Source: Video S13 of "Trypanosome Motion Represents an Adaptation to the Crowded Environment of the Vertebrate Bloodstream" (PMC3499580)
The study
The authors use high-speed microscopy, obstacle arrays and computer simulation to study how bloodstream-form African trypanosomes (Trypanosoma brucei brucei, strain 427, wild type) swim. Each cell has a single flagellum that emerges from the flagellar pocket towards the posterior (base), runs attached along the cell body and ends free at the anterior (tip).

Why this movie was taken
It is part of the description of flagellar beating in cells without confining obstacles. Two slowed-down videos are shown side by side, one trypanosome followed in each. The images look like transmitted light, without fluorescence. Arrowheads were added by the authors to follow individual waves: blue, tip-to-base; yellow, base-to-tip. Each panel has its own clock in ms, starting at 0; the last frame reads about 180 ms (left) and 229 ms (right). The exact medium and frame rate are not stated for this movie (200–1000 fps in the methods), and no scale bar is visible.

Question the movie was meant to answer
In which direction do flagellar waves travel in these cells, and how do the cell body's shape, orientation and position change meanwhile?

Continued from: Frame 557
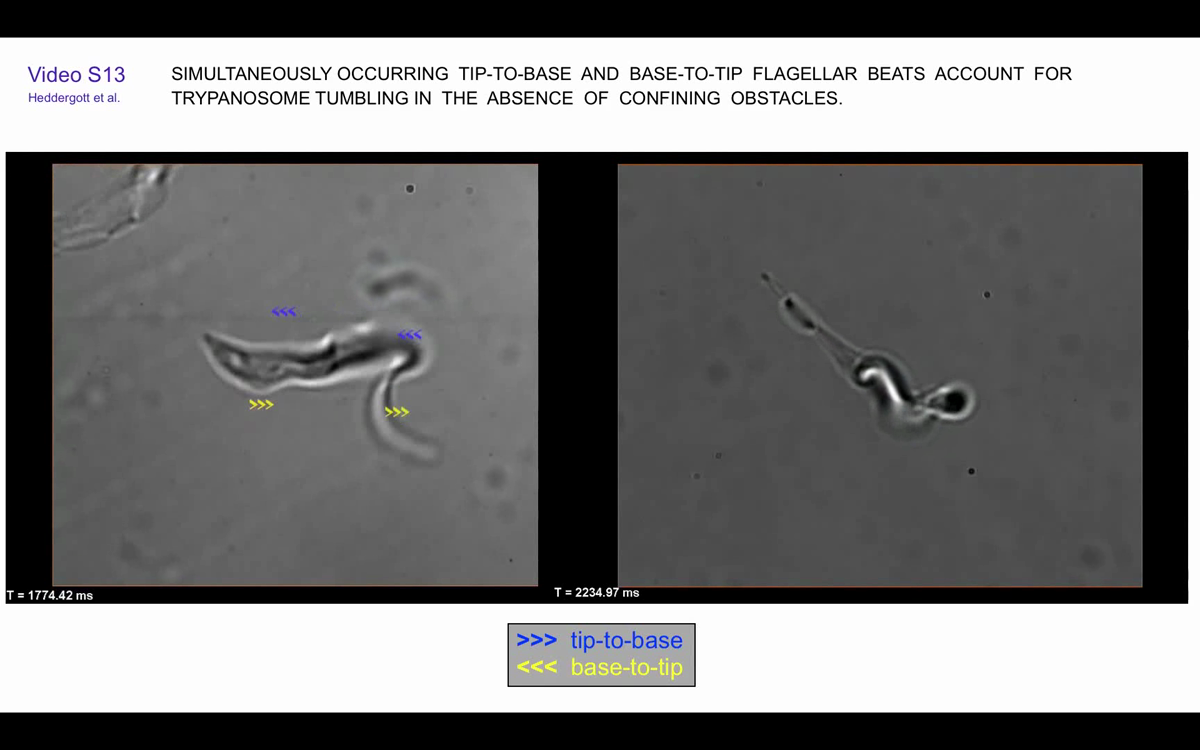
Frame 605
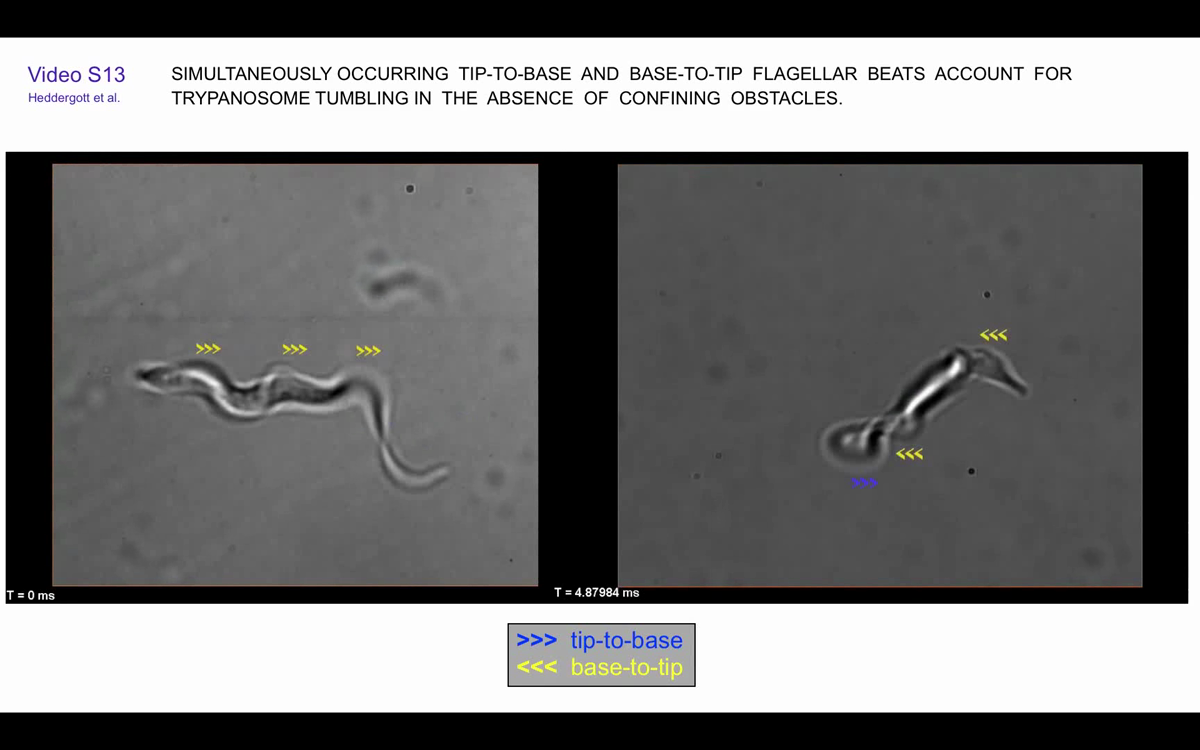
The left trypanosome's distal beats keep their roughly 50 ms rhythm, and its two programs share the flagellum until the clip ends. A tip-to-base bend is marked at the free end by 1794 ms, a new U by 1855 ms and another hook by 1903 ms. The 1855 ms U reaches the body junction by 1877 ms, while the bend ahead of it travels from mid-body to the posterior. A base-to-tip bend, marked beside an opposing one on the rear body at 1855 ms, meanwhile advances to mid-body at a comparable projected speed. The thick body bows into an arch, and its raised posterior ends bent steeply downward: strong reshaping with little travel.

In the right cell, the ringed posterior lengthens by 2342 ms as the unmarked anterior curls and then shortens, probably pitching in depth, but the cell stays in place.

The clocks then return to the start, so the extended left cell and re-hooked right cell show the clip replaying, not recovery.

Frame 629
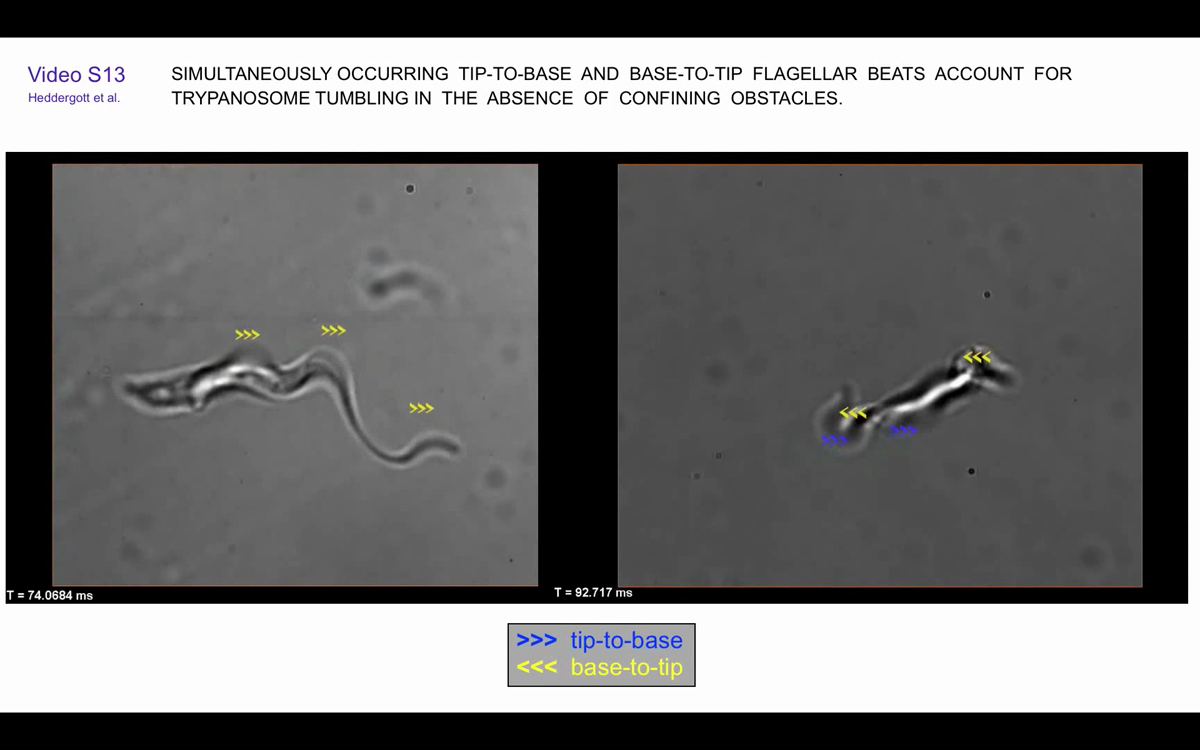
The left trypanosome, replayed from time zero, is driven along its whole flagellum by base-to-tip waves. The leading bend travels about twice as far as the two on the thick body, consistent with the slender anterior being easier to bend. It draws the free end into a small, compact hook by 35-48 ms; as the bend nears the tip, the anterior opens again and extends by 74 ms. The posterior retreats after about 48 ms by roughly a twentieth of the cell's length, so my first note's lack of any backward push held only for the earliest beats. Straightening could explain much of this. The body's bands also rearrange, suggesting roll.

In the right cell, the opposing markers coincide at the kink near 44 ms and have exchanged order by 63 ms, so passage is marked within about 20 ms. A second tip-to-base bend then approaches the same base-to-tip wave as the anterior curls into a compact, probably foreshortened loop. The body tilts by roughly 15° with little travel.

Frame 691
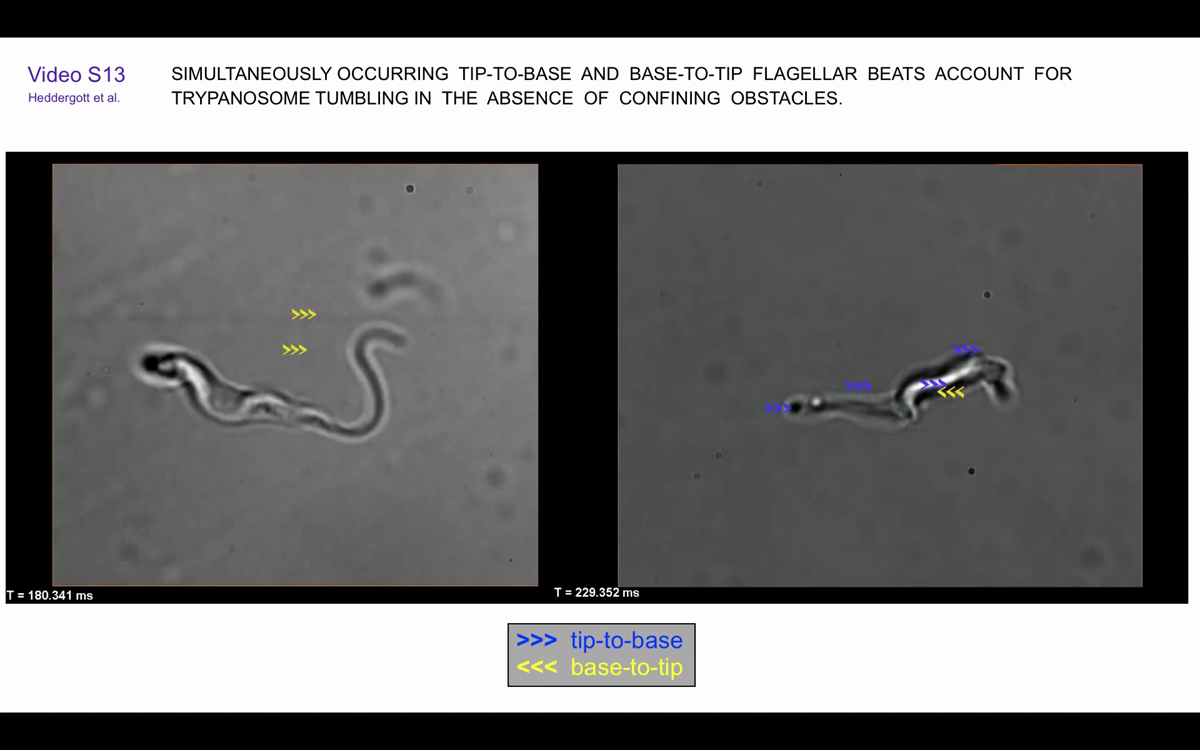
The left trypanosome's base-to-tip waves turn the cell rather than carry it. The leading bend runs off the tip while a new bend is marked at the posterior at about 80 ms, with no tip-to-base bend marked on the cell, so the base is initiating on its own. The slender anterior hangs almost perpendicular to the body by 113 ms, forms a U by 135 ms and ends raised on the opposite side at 180 ms. The body tilts roughly 20°, and its posterior ends compact and dark, probably pitched in depth. The earlier retreat does not accumulate: the posterior has shifted back inward. The last markers lie off the cell, so I cannot match them to bends.

In the right cell, the anterior loop opens into a long arm by 176 ms as its base-to-tip marker disappears. Successive tip-to-base bends follow, moving about two to four times faster in projection than the one remaining base-to-tip bend, and the foremost passes it between 176 and 229 ms. The tip ends as a dark spot, probably pointing through depth. Although tip-to-base bends dominate, the posterior stays put, so the cell extends rather than swims.

The clip then holds still, so the final stillness is not flagellar arrest.

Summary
Each trypanosome is moved by one flagellum whose dynein-driven bends are transmitted to the attached, elastic cell body. Where viscosity dominates, changing bends reshape or turn the cell but need not carry it far. The left cell began with base-to-tip waves only. Tip-to-base bends were marked from about 261 ms; unmarked tip hooks recurred every 45-48 ms at 450-540 and 680-780 ms, between passing base-to-tip bends (marked at 641 and 879 ms). From 1018 ms distal beats came steadily, on average every 49 ms (single intervals about 35-61 ms), without a lull until about 1.9 s. From 1143 ms basal bends joined them, about every 70 ms. In other T. brucei, distal beating near 18 Hz and base-to-tip beats near 5 Hz were reported (PMC4752354). The right cell ran opposing waves from the start. Its slender anterior folded repeatedly; at 873-1054 ms the arm swung about 100° and the whole-cell axis about 65°. Both cells bent, tilted and probably rolled and pitched, with little net travel; the left cell crept anterior-first by roughly a sixth of its length during the mixed beating. The clip then replayed from zero and froze at 180/229 ms, so that stillness is not flagellar arrest.

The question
Waves travel in both directions, often together on one flagellum. Meanwhile the body bows, folds where the anterior joins it, and reorients, while its position changes little. The movie answers this clearly for overall shape, in-plane orientation and position, but only partly for wave direction, which often rests on the authors' arrowheads. Bends are independently traceable in the left cell at 0-39 ms (base-to-tip), at 1307-1349 ms (tip-to-base) and, unmarked, at 450-540 and 680-780 ms (tip-to-base). Opposing markers share one cell at 1159, 1462 and 1578 ms (left) and 1464 and 1845 ms (right). That mixed beating causes tumbling, as the on-screen title says, is supported but unproven: the left cell also turned under base-to-tip waves alone (109-180 ms), and roll is inferred from two-dimensional images.

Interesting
First, opposing bends seem to pass each other rather than cancel (right cell, 44-63 ms and 2059-2191 ms). The axoneme may transmit two bends through one region, or one may be re-formed beyond the meeting point. Confidence is moderate, because identities depend on markers. Three-dimensional high-speed tracing of flagellar curvature would test it.

Second, the two initiation sites can work alone but may be coupled when both run. In the left cell a basal bend started at about 80 ms with no tip-to-base bend marked, and distal bends started at 1018-1101 ms with no basal one. Yet from 1143 ms, eight of eleven basal starts came within about 20 ms of a tip-to-base bend reaching the posterior, somewhat more than chance would give (about 4.5). Confidence is moderate for separate sites and low for coupling. Longer recordings could test phase correlation, and laser-severing the flagellum could show whether each part starts bends alone.

Third, the right cell's posterior often stays put, even when only a base-to-tip bend is marked (2123-2191 ms). Unmarked hooks at its free tip (about 2010 and 2074 ms) suggest that distal beats had not stopped, so opposing thrust may still explain it; it may also be tethered to glass, or thrust may point out of plane. Confidence is low, since that end swung freely around 1120-1600 ms. Imaging far from surfaces, with non-stick coating and tracer beads, would separate these.

